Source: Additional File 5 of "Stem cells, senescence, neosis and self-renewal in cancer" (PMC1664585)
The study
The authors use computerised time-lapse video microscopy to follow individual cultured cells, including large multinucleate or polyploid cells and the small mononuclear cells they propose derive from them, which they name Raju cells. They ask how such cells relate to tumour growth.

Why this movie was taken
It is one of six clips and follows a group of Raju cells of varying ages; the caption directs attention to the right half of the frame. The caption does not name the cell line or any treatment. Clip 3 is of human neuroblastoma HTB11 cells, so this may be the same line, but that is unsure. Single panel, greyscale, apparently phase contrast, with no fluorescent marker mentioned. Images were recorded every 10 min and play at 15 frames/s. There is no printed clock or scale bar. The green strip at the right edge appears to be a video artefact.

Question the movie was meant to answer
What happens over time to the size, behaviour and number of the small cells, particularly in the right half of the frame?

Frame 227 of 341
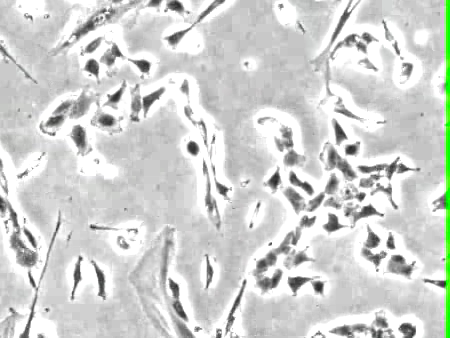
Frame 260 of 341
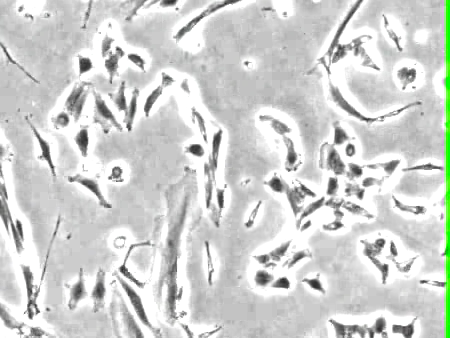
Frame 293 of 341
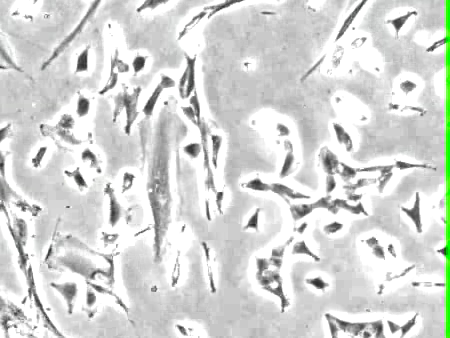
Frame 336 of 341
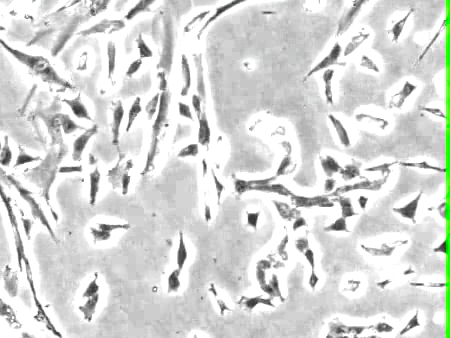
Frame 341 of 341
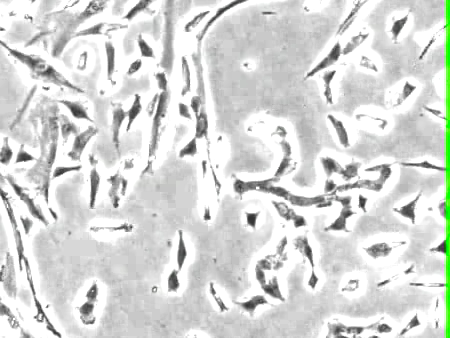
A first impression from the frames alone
Three compact small cells come to share one outline, which then re-spreads as a single body. At frames 292-293 the group shows three distinguishable compact bodies. They press into an arch (302), then parallel refractile pieces (311-321), then one spindle-like outline (331-336), and one darker spread body at 341. The notes follow only the re-adhering end product. This is the reverse of the separation the authors interpret as budding. Fusion, cell-in-cell engulfment, tight overlap, or one cell leaving or dying could explain it. Entosis and tumour-cell fusion are known in other systems; which applies here is a guess. If fusion, small cells could return to a multinucleate state, so traffic between small and large cells would run both ways.

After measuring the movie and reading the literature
Three small cells huddle; no proof of fusion
In one group of three small cells, visible borders vanished and came back twice before the final merged-looking body, so that body is more likely another huddle than a fusion, but the movie stops too soon to be sure.

The tests that would settle this cannot be run: no membrane or nuclear marker exists, and the movie stops 40 minutes after the final merged body appears. What follows concerns one group of three small cells.

The first reader's start and end are really there: three compact bodies at 292 and one dark body at 337-341. Following every frame from 284 shows no cell leaving or dying. Dark area is about 215 pixels at 302-304, 271-289 at 317-320 and 240 at 341, which argues against large loss.

The sampled stills hid that visible borders had already vanished and returned, in 2 of 2 earlier episodes. At 306 all three bodies form one outline, with no pixel brighter than 187 inside it; by 308-309 gaps are back. At 313-316 only the upper and lower bodies run together, the left one staying apart; they part at 317 and stay visibly double to about 330. Loss of a visible border in these cells therefore does not by itself show fusion. The bright ring at 332 lies where the gap was at 330, suggesting trapped halo; that is inference. At 341 a bright curl lies inside the body and a process with its own dark tip projects from it.

Some measurements go the other way. The final state lasts at least 5 frames, against 1 for the earlier three-body merger and 4 for the pair. All 5 last frames lack a bright gap at the strict threshold, in both directions, and at 339-340 the main body has a single dark lobe; a looser threshold does find bright pixels, which may belong to the process. Re-separation is never seen. I therefore put reversible contact at 0.82, fusion at 0.09 and engulfment at 0.04. The cause of the huddling is untested.

Elsewhere, bodies in this corner that ran together at 199-205 were distinct by 208-210, though division was not excluded. In S4, one group of small cells touches and parts twice. S3 and S6 were only sampled; S1 and S2 were not opened.

The passages of the source paper read do not describe the event, and its only figure is a drawn scheme. It does cite avian Raju-like cells that fused again, so two-way traffic is not a new idea. The nearest study opened found that almost all multinucleated myxofibrosarcoma cells came from failed cytokinesis, with one apparent fusion. What remains is a caution about reading vanished borders, not a new result.

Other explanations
1. Fusion of two or three cells (about 0.09). For: 5 of 5 last frames without a gap at the strict threshold, one lobe at 339-340, no exit, no large area loss. Against: 2 of 2 earlier border losses reversed; a process and internal bright line remain; only 40 min seen. Not excluded.

2. Cell-in-cell engulfment (about 0.04). For: a bright ring at 332, which could be a vacuole rim. Against: it lies where the gap between bodies was at 330, so trapped halo suffices; no rounded inner cell is seen. Not excluded.

3. A cell leaves or dies (about 0.02). Against: no exit, blebbing or debris in any frame 284-341; area returns after the pale phase.

4. Rejoining daughters of an incomplete division (about 0.03). For: a thin bridge joins left and lower bodies at 313-323. Against: no rounding or metaphase seen in this trio in 284-341; the right-hand body is separate from about 246 to 301. Earlier kinship of the other two was not traced.

5. Codec fault: heavy blocking occurs at 195 and 270-273, not at 284-341. It may blur borders but does not create the sequence.

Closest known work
Nearest opened: PMC2669054 (opened, passages). Live video of two myxofibrosarcoma lines; almost all multinucleated cells arose by division without cytokinesis and 'only one cell seemed to be fused'. Same: live imaging asking fusion versus division. Differs: other cell lines and nuclei followed; here nuclei are not visible.

PMC1664585 (opened): cites re-fusion of avian Raju-like cells (Solari original not opened). Same idea; here fusion is not shown.

PMC10614354 (opened, passages): PEG fusion and division errors giving giant NIH/3T3-derived cells; no comparable live event found.

PMC9332840 (opened, passages): review; giant cells by fusion, mainly macrophages.

Not opened, abstract openings only: PMC9957731, PMC8334289, PMC9865596, PMC11394378 (polyploid giant cells, neosis, amitosis); PMC9102690 (entosis).

Left as new: nothing established. That touching cells can look like one in phase contrast is general knowledge; no paper opened here tests it in these cells.

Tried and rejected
Connected-component counts at five thresholds and dark-lobe counts vary too much to count cells. A column-only gap measure could miss side-by-side borders, so it was repeated along rows and at a second threshold. That check showed the 313-316 merger involved only a pair, and weakened the claim that the final body matches earlier states. S3 and S4 tested as re-encodes of this movie: different fields (31-44 grey levels apart). The upper-right small group (252-340, every fourth frame) showed shifting contacts and no clear fusion. Searches on contact, entosis and labelled fusion gave no closer case.

